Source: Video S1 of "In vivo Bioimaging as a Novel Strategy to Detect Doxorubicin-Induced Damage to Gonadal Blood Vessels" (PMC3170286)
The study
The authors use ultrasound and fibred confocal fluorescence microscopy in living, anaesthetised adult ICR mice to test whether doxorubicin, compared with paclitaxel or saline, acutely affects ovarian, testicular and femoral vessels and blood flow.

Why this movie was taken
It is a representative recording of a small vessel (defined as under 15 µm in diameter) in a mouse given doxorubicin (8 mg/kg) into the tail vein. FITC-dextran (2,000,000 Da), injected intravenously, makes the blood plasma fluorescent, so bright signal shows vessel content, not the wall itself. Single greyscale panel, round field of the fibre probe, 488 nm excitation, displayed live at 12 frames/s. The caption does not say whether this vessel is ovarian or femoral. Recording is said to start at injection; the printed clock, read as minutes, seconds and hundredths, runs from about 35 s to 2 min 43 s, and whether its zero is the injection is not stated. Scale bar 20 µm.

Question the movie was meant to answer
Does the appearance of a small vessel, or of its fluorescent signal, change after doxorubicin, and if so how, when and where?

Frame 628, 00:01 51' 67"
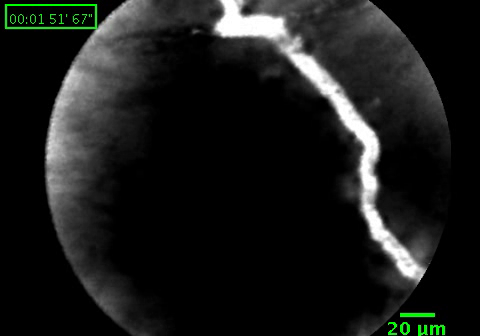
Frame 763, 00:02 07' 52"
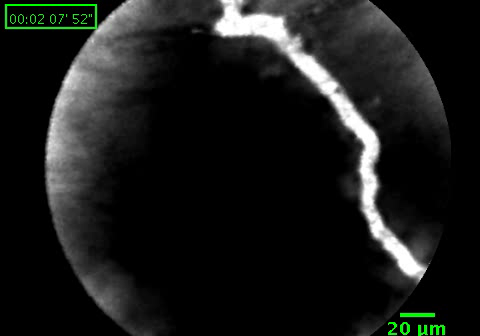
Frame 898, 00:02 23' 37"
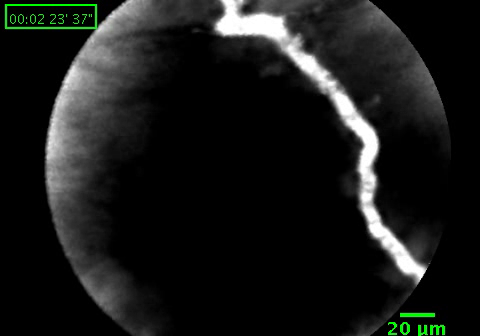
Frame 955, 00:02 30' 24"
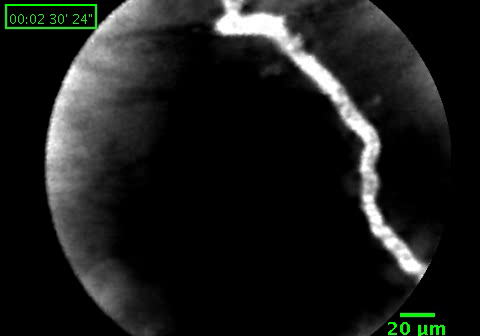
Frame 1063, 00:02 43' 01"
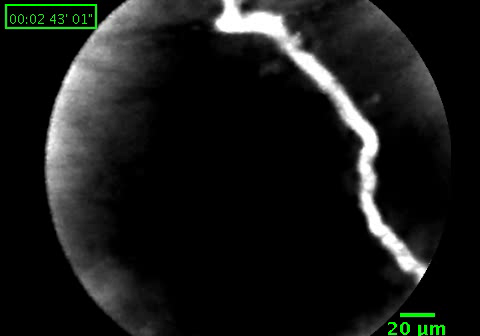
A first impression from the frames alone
The ragged margin clears within a quarter second just as dark cells fill the wide segment. Seen: at 145–146.6 s the margin is scalloped. At 146.8 s it is straight and the lumen is back to about 10 µm. In that same frame the wide segment is darkly mottled, and it is saturated again by 147.3 s. Inference: wall-held material detached as a group and was carried into the wide segment, so flow would run from limb to wide segment and the adhesion would be unstable. Reported unstable platelet aggregates after doxorubicin (PMC3779248) would behave this way. It happens once, so coincidence with a red-cell surge is possible.

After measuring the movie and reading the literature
A creeping dark wall patch suddenly lets go
In one small mouse vessel after doxorubicin, a dark patch that had crept along one wall vanished within a quarter of a second, once in the recording, but the burst of dark cells seen next door in that same frame was too large and too widely spread to be that patch alone.

The first reader saw a scalloped vessel margin become straight at 146.8 s, in the frame in which the wide segment above filled with dark cells, and proposed that wall-held material detached and was carried there.

Both events are real, once each as a pair. Inner-margin darkening stayed at 54-74 grey levels through frames 911-925 and fell to 25, then 15-26, from frame 927. It is the largest of only three sustained clearings after frame 150. The bright core doubled in width while the outer outline hardly moved. Position, background and sharpness were steady. The wide segment was darkest of the whole movie at 927 and nearly clear by 929.

The proposed delivery is not supported. The wide segment and side branch gained about 69,000 grey-pixel units of darkness; the margin lost 13,000-25,500. Of 29 bursts, 1 came with a clearing; of 3 sustained clearings, 1 came with a burst. Yet the biggest clearing and biggest burst share a frame, which is unlikely by chance unless hindsight made the match. A shared flow disturbance is my preferred link, coincidence next; neither was tested directly.

Following the margin through time added something. From about frame 750, three dark features slide along that wall toward the neck at about 1-2.5 um/s. Pooled over frames 740-1065 the direction exceeds all 1000 shuffles, while the opposite wall gives p 0.51. That window was chosen with the tracks in view; separate windows were weaker (p 0.053 and 0.19), and the vessel centre in 740-925 also scored (p 0.03). Whole-tissue drift is unlikely because the opposite wall does not move.

The likeliest reading is loosely attached blood-borne material creeping and letting go (about 65%). Release itself, cell type and cause are inferred. Published leukocyte rolling after LPS is faster, 4.6-7.3 um/s (PMC3919751), which counts mildly against ordinary rolling. Flow direction remains unproven.

The source paper shows only this vessel's first 10 s (Fig 3B), its supplementary figures are ultrasound, and its text describes no adhesion or release. The same group later wrote of unstable platelet micro-aggregates on the wall after doxorubicin (PMC3779248), without a release event in the passages I read.

Video S2 showed no clear track; injected 40% tracks were detected, 25% ones only marginally. There is no control movie. This is one vessel and one event: a real clearing, a mostly wrong causal link, and a known kind of behaviour.

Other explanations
CAUSE OF THE SAME-FRAME MOTTLING (sum to 100%):
a. Shared flow disturbance sweeps the wall and brings other cells: 45%. For: limb core darkened to 21.9 at 925, just before; top branch and lower limb also changed at 927; the largest clearing falls exactly on the largest mottling (1 of 183 kept frames after 700; 3 of 183 exceed 20). Against: core darkening of similar size at 897 and 945 was followed by no burst; no mechanism seen.
b. Coincidence: 30%. For: bursts >10 are frequent in this stretch (5 of 33 kept frames in 911-975); 28 of 29 bursts have no clearing. Against: the exact match above is unlikely by chance (about 0.5-1.6%), though the pair was picked after the fact.
c. Released patch contributes a minor part: 15%.
d. Released patch is the main source (first reader): 10%. Against: mass, top branch, 1 of 3 clearings only.
CAUSE OF THE CLEARING, besides release (65%):
e. Red cells skimming one wall, stream altered after 927: 15%. For: grey, semi-transparent. Against: tracks persist 6-14 s.
f. Local one-sided wall contraction travelling and relaxing: 10%. Against: 0.24 s relaxation, outline nearly fixed.
g. Focus, drift, display or splice: 5%. Against: checks.
h. Other: 5%.

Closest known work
Nearest: PMC3779248 (opened by passage), same group. Doxorubicin raises platelet adhesion to endothelial cells 5.7-fold and lowers ADP-induced aggregation; the discussion says intravital imaging 'demonstrated formation of unstable platelet micro-aggregates on the vessel wall'. Same: unstable wall-bound material minutes after doxorubicin. Differs: passages read show no tracking, timing or release event. Left as new here: three creeping tracks and one abrupt sustained clearing, in one vessel, cell type unknown.
PMC3919751 (opened by passage): mouse mesenteric leukocyte rolling 28-61 um/s unstimulated, 4.6-7.3 um/s after LPS. Same: slow wall-bound motion. Differs: faster, no doxorubicin. Its speeds count against ordinary leukocyte rolling here.
PMC3170286 (source, opened): no release.
PMC1550823 (platelet and leukocyte rolling in septic rat liver): abstract hit only, not opened.

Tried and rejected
Single-threshold edge roughness: only 0.71 -> 0.68 at the event, and r about -0.02 with wide-segment darkness over the late movie. Whole-window velocity fits were dominated by stationary features, several returning 0. Lag test at 840-925 gave inconsistent signs, where tracks overlap. Centre band at 740-925 also scored toward the neck (p 0.03), so motion may not be confined to the wall. Flow from dye arrival and lag correlation: no answer. First S2 kymographs had no positive control and one blank trace; replaced by a check. My earlier '4-5 fold' mass mismatch was too narrow and is now 2-5 fold. My earlier statement that frame 567 had no clearing rested on a test that began at frame 700; a check now covers it.

